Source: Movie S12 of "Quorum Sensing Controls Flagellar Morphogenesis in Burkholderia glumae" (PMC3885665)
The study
The authors compare wild-type B. glumae (BGR1), a plant pathogenic bacterium of rice, with two quorum-sensing mutants, tofI (BGS2) and qsmR (BGS9), at 28°C and 37°C. They examine flagella by electron microscopy, flagellar gene expression, and the movement of individual cells.

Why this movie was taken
It is one of a set of twelve recording individual cells of each strain at the two temperatures. It shows BGS9, which lacks QsmR, a quorum-sensing-dependent transcriptional regulator, after culture at 37°C on 0.3% soft agar plates (about 20 h). Cells were taken from the plate and observed in LB broth by phase contrast with a 40× objective. Single panel, greyscale, no fluorescent marker; the bacteria appear dark on a grey background. The caption does not say which plate region was sampled. Clips are said to run 30 s in general, but the real frame interval of this file is not stated; there is no printed clock or scale bar.

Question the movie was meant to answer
How, if at all, do individual cells of this mutant move at 37°C?

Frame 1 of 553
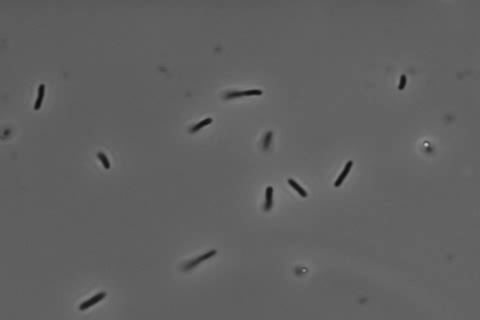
These are single rods of *Burkholderia glumae*, a rice pathogen that swims, when it swims, with polar flagella turned by ion-driven rotary motors in the cell envelope. From earlier work on this species, TofI makes the quorum signal octanoyl-homoserine lactone, TofR senses it, and the pair switches on qsmR; QsmR then activates the flagellar master regulator flhDC and so the genes that build the filament and motor. BGS9 lacks QsmR, so the test is whether any cell can still propel itself after growth at 37°C. Flagella are too thin to see in phase contrast, so motion must stand in for them: a swimmer should cover many body lengths along a directed path, whereas a cell without working flagella should only jiggle, turn and drift.

About eleven dark, intact rods lie well apart, so neighbours should not obstruct them. The longer ones may be nearing division; one is thinner midway along, perhaps two daughters still joined. Several have one pole sharp and the other blurred, so they tilt through the focal plane, either suspended or held to the glass by one end. Others lie flat. One frame cannot separate swimming from Brownian motion or attachment, so motility is still undecided.

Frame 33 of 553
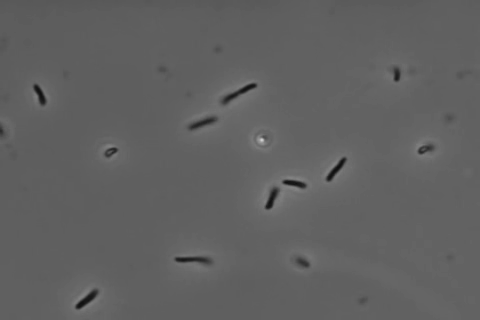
The cells of this mutant are being turned by thermal collisions with the medium, with no sign of propulsion. Every rod that can be followed stays within about a body length of its starting place, and neighbours turn independently and erratically: the right-hand rod of the central trio swings toward horizontal, then partly back. The cells also tip in depth. One rod above the trio rises until it is seen end-on as a bright spot, while the long lower rod see-saws, its blurred pole switching ends. That argues against the tethering by one end I considered earlier, for these cells at least; the bright objects I left uncounted are also upright rods, making about fourteen cells.

If the clip is about 30 s, this is under two seconds, in which a typical flagellated swimmer should cover several body lengths. Missing or unpowered flagella would both fit. Lost QsmR activation of flhDC is an obvious candidate cause but probably not enough by itself: in the companion movies this mutant swims when taken from the outer plate region at 28°C, and wild type swims at 37°C. Mutation and heat together may be needed.

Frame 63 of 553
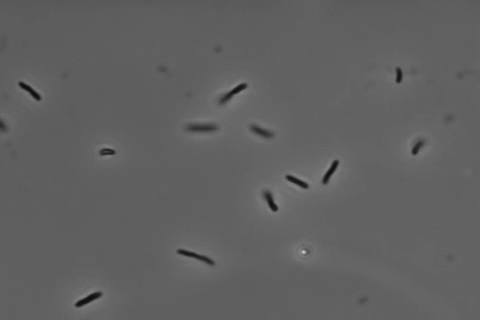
The mutant cells are still only tumbling in place, and the way each one turns fits thermal rotation better than a working motor. The rod that stood end-on above the central trio tips over and lies blurred out of focus, while the short rod at lower right goes the other way, from oblique to end-on, then partly down and up again. In the trio, the middle rod tilts one way and then swings back past its starting angle. A cell tethered by a turning flagellum should circle steadily in one direction, so these reversals argue against that for this cell.

The short rods turn over in depth most readily, whereas the long, waisted upper rod barely changes heading. That is expected of passive rods, because drag on rotation rises roughly with the cube of length.

Every cell remains within about a body length of its starting place and the small shifts share no direction, so neither swimming nor bulk flow is evident. Missing and unpowered flagella remain indistinguishable here.

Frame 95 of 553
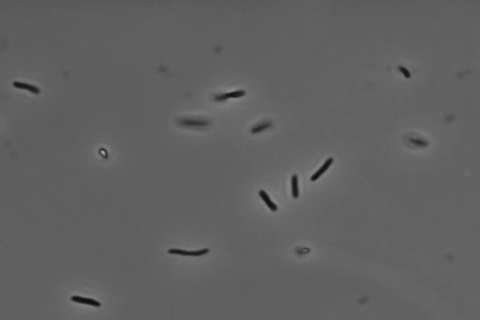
The mutant cells keep turning without travelling, and longer rods now turn appreciably too. The lower-left rod swings about 40° through horizontal, while the waisted upper rod turns about 25°. My earlier remark that it barely changes heading held only for that interval. If the clip lasts about 30 s, turns of tens of degrees in under two seconds are plausible for thermal rotation of micrometre-scale rods.

The short cells still tip furthest: the one at upper right passes through end-on and lies down again. The trio's middle rod turns about 60° with a brief backward step. One-way turning over so short a time does not by itself show a motor, and neighbours turn in opposite senses, so no shared swirl explains it.

The long lower rod's bend reverses after it looks nearly straight, probably because a bent cell rolled or flexed at a division site. Most cells shift slightly toward the same side, perhaps weak drift, but none makes a directed run.

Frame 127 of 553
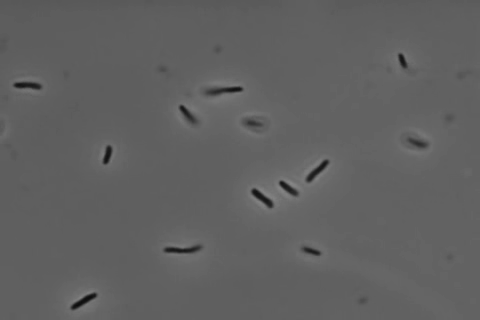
The mutant cells are still being rotated passively, and the reversals strengthen that reading. The lower-left rod swings about 45° back through horizontal, undoing its previous turn. In the trio, the right rod flattens and then returns to about its starting angle, while the left rod steepens before turning shallower; only the middle rod turns steadily one way, by roughly 50°. Motor-driven circling in one direction would not explain the first three.

Both upright short cells lie down, the left one abruptly and the lower-right one gradually, as expected for small rods tipping freely in depth. The cell above the trio blurs into a ringed image, so it has probably moved out of the focal plane.

Central cells shift about a quarter body length the same way, but some outer cells barely move, the lower-right one goes the opposite way by about half its length, and the upper-right one moves about as far in a third direction. Any shared drift is therefore weak beside each cell's own diffusion over so short a time, and no cell makes a run.

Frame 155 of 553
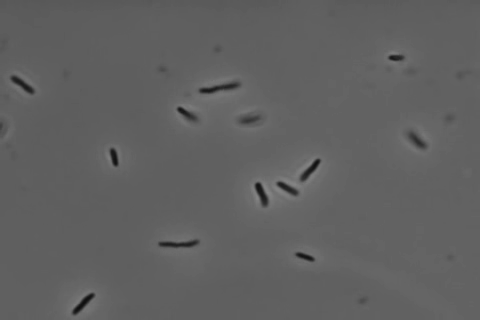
The mutant cells are still rotating without propelling themselves, and the middle rod of the trio, the one steady turner last time, now wavers too. It flattens, steepens and flattens again before ending about 30° below horizontal, so its earlier one-way turn was probably a run of chance steps. The lower-right short rod swings about 30° and returns, and the lower-left rod steepens, shallows and steepens again. The upper-right short cell turns about 45° one way and then about 110° back the other, while the short left cell swings through vertical abruptly and then eases partly back. Such uneven steps fit thermal rotation of small rods better than a motor.

The waisted upper rod see-saws in depth, its blurred pole switching ends, so it too is free to tip. The trio's middle and right rods come close without visibly sticking.

Most shifts are under half a body length, and nearly all lean slightly to the same side whatever the cell's heading, which suggests weak drift. No swimmer appears; missing and unpowered flagella remain equally possible.

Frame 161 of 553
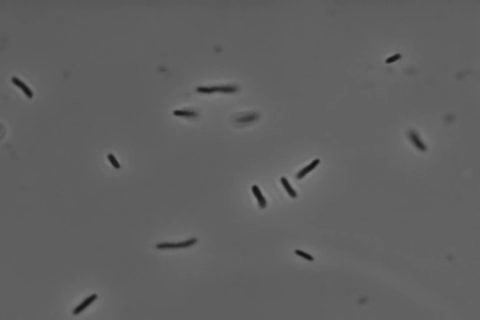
The mutant cells continue to be turned by thermal collisions without gaining any travel. If the clip lasts about 30 s, this interval is only about a third of a second, yet the trio's middle rod steepens by about 30°, the short left cell turns roughly 25° while foreshortening and lengthening as it tips in depth, and the waisted upper rod turns only about 10°. That broad ordering by length is what rotational drag would give, although the modest turn of the lower-left rod shows that chance varies between cells.

The middle rod's turn goes one way, but after its earlier reversals this is probably another chance run. Its left neighbour swings nearly upright and then turns back, so the two are not rotating in step.

Most cells shift about a tenth of a body length toward the same side, with the lower-left rod going the other way. A typical swimmer would have covered a body length or more; none does. Whether flagella are absent or unpowered remains open.

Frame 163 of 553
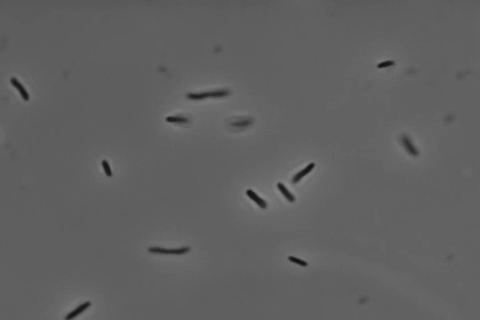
The mutant cells are carried together here, most likely by a brief pulse of fluid rather than by their own motors. Nearly all shift toward the same side whatever way they point, some almost sideways, and most of the displacement comes in one frame step before slowing. Swimmers would not start and slow in unison or ignore their long axes. Most move about a quarter to half a body length, but the upper-left rod and the trio's left rod move much less. A stage jolt alone would shift every cell equally, so flow that varies with place or depth fits better.

The trio's left rod turns about 20° as its upper pole moves with the others while its lower pole barely shifts, perhaps through shear, chance rotation or brief contact with the glass. The short left cell turns the opposite way by roughly 15°. Across the cells, turning in that one step is about twice its usual size, which again suggests shear. No cell shows propulsion.

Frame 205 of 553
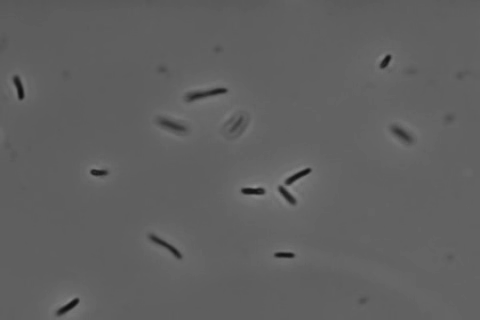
The mutant cells are back to turning individually, and the pulse of fluid has not grown into a steady stream. The short left cell stands up end-on, briefly appearing bright, then lies down again roughly across its old heading. The lower-right and lower-left rods each turn past horizontal or toward it and then swing back, as chance rotation would produce.

The long lower rod and the trio's left rod turn one way instead, each by about 40°, in opposite senses. For the long rod that is a large but plausible thermal turn over about two seconds, though residual shear could contribute. Its bend also changes, so it probably rolled.

The lower-right cell and the blurred right-hand rod shift about half a body length or slightly more, partly along their axes. That is far too slow for typical swimming; diffusion, easiest lengthwise, with weak drift suffices. The trio's middle and right rods nearly touch, but sticking is not evident.

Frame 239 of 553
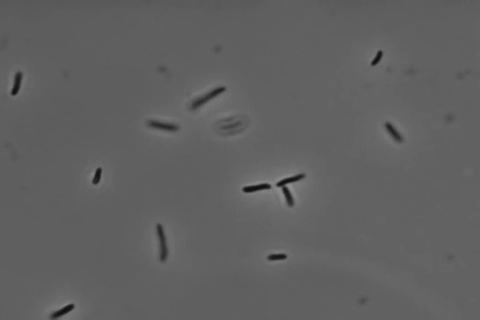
The mutant cells are still tumbling without swimming, though the long lower rod tests that reading hardest. It turns about 45° one way, mostly in the later part of the interval, while its middle barely moves. If the clip lasts about 30 s, that is large for so long a cell; chance remains the likeliest cause, perhaps helped by depth tilt or residual shear. Its bend fades again, consistent with rolling.

Other cells show reversals: the upper-left rod rocks through vertical several times, and the lower-right rod dips one way before swinging back the other. The short left cell nearly stands on end, then lies down and steepens, while the trio's left rod levels and so looks longer.

The trio's middle and right rods now appear to touch, but the near-contact moves from pole toward flank, arguing against a fixed pole-to-pole join. Several outer cells shift gradually toward the same side by up to half a body length, at differing headings, which suggests weak drift rather than propulsion.

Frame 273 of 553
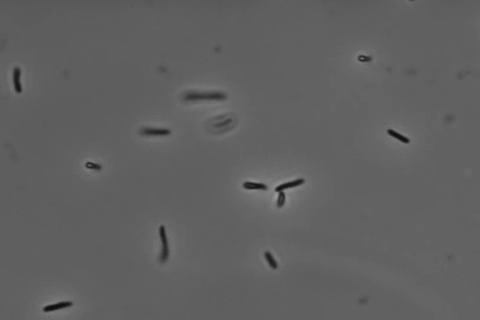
The mutant cells are still tumbling in place, and the shorter ones give the largest turns. The short left cell swings about 90° one way in uneven steps while tipping toward end-on, which alone could suggest a motor, but thermal rotation can produce such a turn in a short rod over roughly two seconds, and depth tilt exaggerates the apparent angle. The lower-right rod also turns almost 90°, through vertical, but then swings back by about 25°. The upper-right short cell first rotates one way, then reverses through a larger angle. Neighbours still turn in opposite senses, so a shared swirl is unlikely.

The upper-right cell also shifts by most of a body length, but partly sideways to its axis, and many cells edge the same way by less, which favours weak drift plus diffusion over swimming.

In the trio, a narrow gap opens between the middle and right rods before they meet again nearer their poles. That weakens the case for firm sticking, though a loose attachment remains possible.

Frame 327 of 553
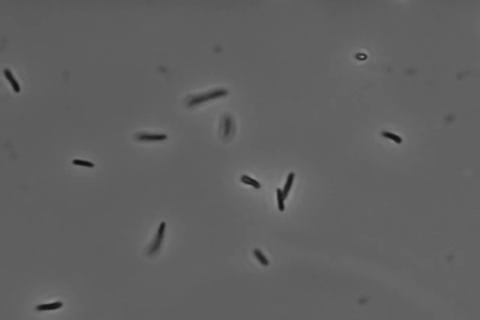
The mutant cells are still being turned by thermal collisions, and the trio gives the clearest case. Its right rod steepens by about 50° one way, mostly in the later part, while the middle rod beside it swings out by about 40° and then returns to near vertical. Their meeting point slides from pole against pole to pole across flank until they overlap. That argues further against a fixed junction, though loose adhesion or crossing at different depths remains possible.

The rod above the short left cell see-saws through horizontal, and the lower-left rod steepens and returns. The upper-right short cell lies flat before standing nearly end-on again, so it is still free in depth.

Most sharply focused cells edge the same way by up to half a body length, whatever their heading, while the two blurred upper rods do not. This suggests weak drift that varies with depth. No cell makes a run, and missing or unpowered flagella still fit equally.

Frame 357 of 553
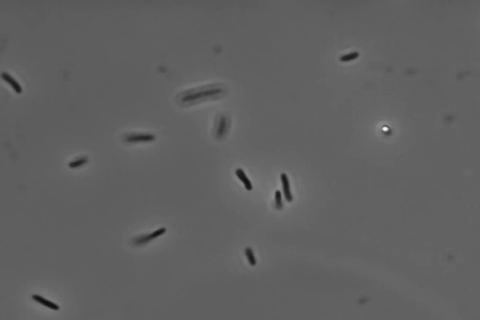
The mutant cells are still tumbling passively, and the trio's two near-touching rods now come apart. A clear gap opens between the middle and right rods, and they turn independently: the right one swings about 35° through vertical, while the middle one rocks to and fro before foreshortening as it tips in depth. This makes firm adhesion unlikely and favours the earlier contact being chance crossing.

Short cells still turn freely in depth. The upper-right one lies down from near end-on, while the one below it abruptly stands up as a bright spot. The short left cell rocks repeatedly through horizontal. The long lower rod turns about 40°, then eases slightly back, as chance rotation could produce.

The waisted upper rod becomes ringed along its length, so it has probably shifted further from the focal plane. Most cells drift the same way by up to about half a body length, including slightly the blurred upper rods this time, whatever their headings. No cell swims directionally, so absent and unpowered flagella both remain possible.

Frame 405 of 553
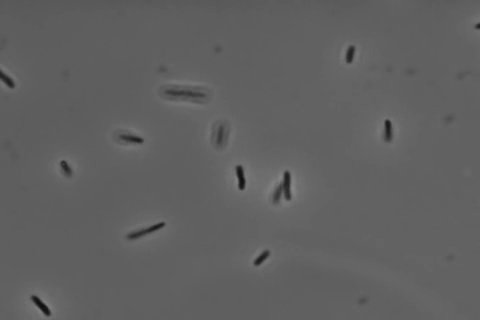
The mutant cells are still tumbling without travelling, and the upper-right short cell now makes the largest net turn of the interval. It ends about 120° from its starting angle, but midway it turns back by about 25° before moving on quickly, which suits chance thermal steps in a short rod better than a steady motor. Others reverse: the trio's left rod rocks to and fro, and the lower-right rod swings past vertical, partly returns and swings out again.

The trio's middle and right rods cross, part and nearly meet again. The middle one blurs while its neighbour stays sharp, so they probably pass at different depths rather than adhere. The end-on cell stays upright for much of the interval, then lies down, and the long lower rod levels into focus with a constriction midway, perhaps a division site.

Left-hand cells drift outward, by up to about half a body length, and another cell edges in slowly at the opposite border. Right-hand cells barely shift, and the lower-right rod moves the other way, so drift is uneven. None swims, with flagella still possibly absent or unpowered.

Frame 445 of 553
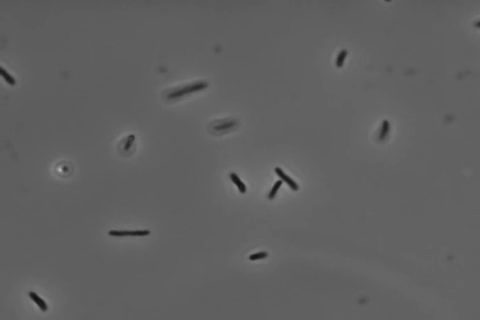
The mutant cells are still tumbling without propulsion, as reversals in cells of different lengths show. The upper-right short cell swings about 45° and mostly returns, the lower-left rod flattens then steepens again, and the long lower rod wavers as it settles near horizontal. The rod above the short left cell turns about 75° one way, but unevenly and while tipping in depth, which chance rotation could produce. The short left cell stands up end-on and stays there as a bright spot.

The trio's right rod swings out by about 40°, and the middle rod comes into focus with one pole against its flank. Their shared sharpness weakens my suggestion of passing at different depths: they may now touch. Their angle opens from narrow to nearly perpendicular, so any attachment is not rigid.

The long lower rod shifts by less than half a body length along its axis, while others move less or differently. Diffusion with weak, uneven drift suffices; none swims, and absent or unpowered flagella both remain possible.

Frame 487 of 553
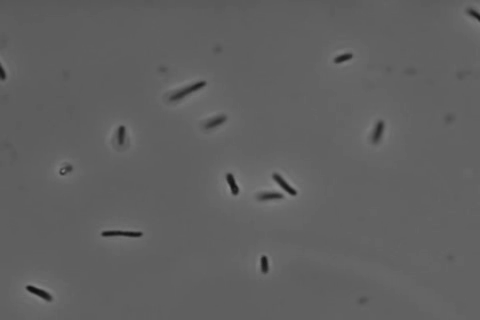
The mutant cells are still tumbling in place, and the two trio rods that seemed to touch come apart again. The middle rod's pole leaves its neighbour's flank as it swings down by about 60°; it then swings partly back and nearly meets the flank once more before a gap reopens and its outer pole blurs as it tips in depth. The right rod flattens, then regains its angle. Any contact was therefore brief, with no sign of lasting adhesion.

The lower-right rod turns about 90° one way, but mostly in a middle burst before stalling, which suits chance rotation of a short rod better than steady motor-driven circling. The rod above the short left cell and the long lower rod both turn and return; the latter's bend appears and fades, consistent with rolling. The short left cell lies down, then tips back toward end-on.

Shifts stay within about half a body length and differ in direction. None swims; absent and unpowered flagella remain indistinguishable.

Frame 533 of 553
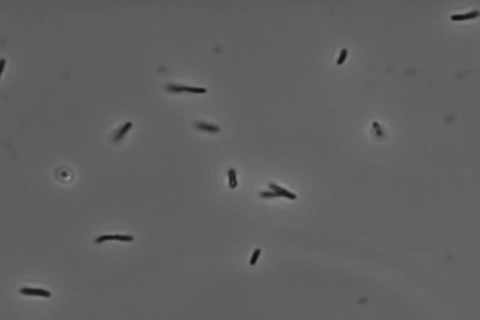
The mutant cells are still being tumbled by thermal collisions, and almost at the end of the clip none has swum. The trio's left rod flattens unevenly, then swings back through vertical as one pole tips in depth. The middle rod turns down until it is parallel with its right neighbour, returns, and meets that flank again while the right rod flattens. Repeated meeting and parting suggests proximity or loose contact rather than firm adhesion.

The short left cell lies down from end-on and stands up again. The blurred rod above the trio turns steadily one way by about 40°, and the waisted rod beside it turns the same way, but mostly in one late step, so shared flow or a common motor rhythm is unlikely.

The lower-right rod shifts by roughly two-thirds of a body length as it wavers, others less; diffusion with uneven drift suffices. These cells therefore show no active swimming at 37°C. Lost QsmR-dependent flagellar expression may contribute, but because this mutant swims from the outer plate region at 28°C in a companion movie, it is probably not the whole cause. This movie cannot distinguish absent from unpowered flagella.

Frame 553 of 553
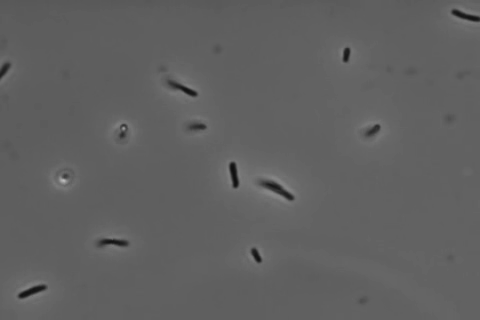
The mutant cells end the clip as they began it, tumbled by thermal collisions without propulsion. The rod above the short left cell tips quickly from oblique to end-on, shows as a bright spot, then starts to lie down, while the right-hand short cell does the opposite. The trio's left rod leans one way, then swings back through vertical as it levels into focus. The lower-left rod turns about 55° and then returns about halfway, and the blurred rod above the trio now steepens and swings back, so its earlier steady turn was probably chance. The trio's middle and right rods close up side by side and stay there, so loose contact remains possible.

Shifts reach about half a body length at most. Across the clip no cell has swum. Companion movies show wild type swimming at 37°C and this mutant swimming from the outer plate region at 28°C, so neither heat nor the lost QsmR alone need stop swimming; the combination probably does, perhaps by leaving too little flhDC-driven flagellar expression. Electron microscopy must decide between absent and unpowered flagella.

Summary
*B. glumae* swims with polar flagella. In earlier work, quorum sensing turns on QsmR, which activates flhDC and so the flagellar genes. BGS9 lacks QsmR, and here its cells behaved as passive rods. If the clip lasts 30 s, separate rods were already turning erratically by frame 33 (about 2 s) and still were at the end. They reversed, tipped end-on and lay down again. The shortest rods turned roughly ten to twenty times faster (as rotational diffusion) than those about twice as long, as drag on a passive rod would predict, though depth tilt inflates the figure. Near frame 163 (about 9 s) a brief pulse moved most cells together regardless of heading, probably fluid flow. The trio's middle and right rods met by frame 239 (13 s), parted by 357 (19 s), and met again.

Nearly every cell ended displaced toward the same side, by roughly one to three and a half body lengths. Once this shared drift is removed, mean-square displacement grows in proportion to time, as for diffusion. In ten frames (about half a second) a cell here typically moved a tenth of a body length and never a whole one, whereas cells in the swimming companion movies typically moved more than one.

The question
Individual BGS9 cells taken from 37°C culture show no active swimming; they tumble thermally and drift slowly. For the cells filmed, the movie answers this clearly. Frames 1, 127, 239, 405 and 553 show the slow, shared displacement with changing headings; 127–205 show the collective pulse and the return to individual turning; and reversals at 155, 273 and 487 argue against steady motor-driven rotation. It answers the cause only partly. In the companion movies wild type swims at 37°C, and BGS9 from the outer plate region at 28°C swims too, whereas tofI cells at 37°C are as passive as these. So heat alone and QsmR loss alone each leave swimmers; together they probably remove them, as if quorum sensing were needed to keep flagella working at 37°C. BGS9 from the inner region at 28°C mostly stayed put, so sampling place matters too. Absent flagella and unpowered flagella would look alike, as might cells that stopped swimming after sampling, and about fourteen cells from an unknown plate region cannot exclude rare swimmers.

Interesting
1. Some long rods are waisted or bent midway, as at frames 127 and 405. They may be daughters still joined, suggesting recent growth or slow separation. Constricted rods also appear in the BGS9 28°C and tofI 37°C movies, so they are not special to this condition. I am moderately confident of the constrictions, less so of the cause. Membrane and DNA stains with time-lapse, compared with wild type, would test it.

2. The middle and right rods repeatedly met and parted, and lay side by side at frame 553. Weak surface attraction is possible, but chance proximity or overlap in depth is equally so; confidence is low. Focal stacks and contact-lifetime measurements against wild type or inert rods would distinguish these.

3. Many cells tipped end-on and lay flat again, and none was clearly held to the glass. Low adhesion could follow from missing flagella or altered surface polymers, but 30 s may be too short for attachment. Confidence is moderate for free tipping and low for the cause. Timed attachment and wash assays with wild type, BGS9 and a complemented strain would test this.

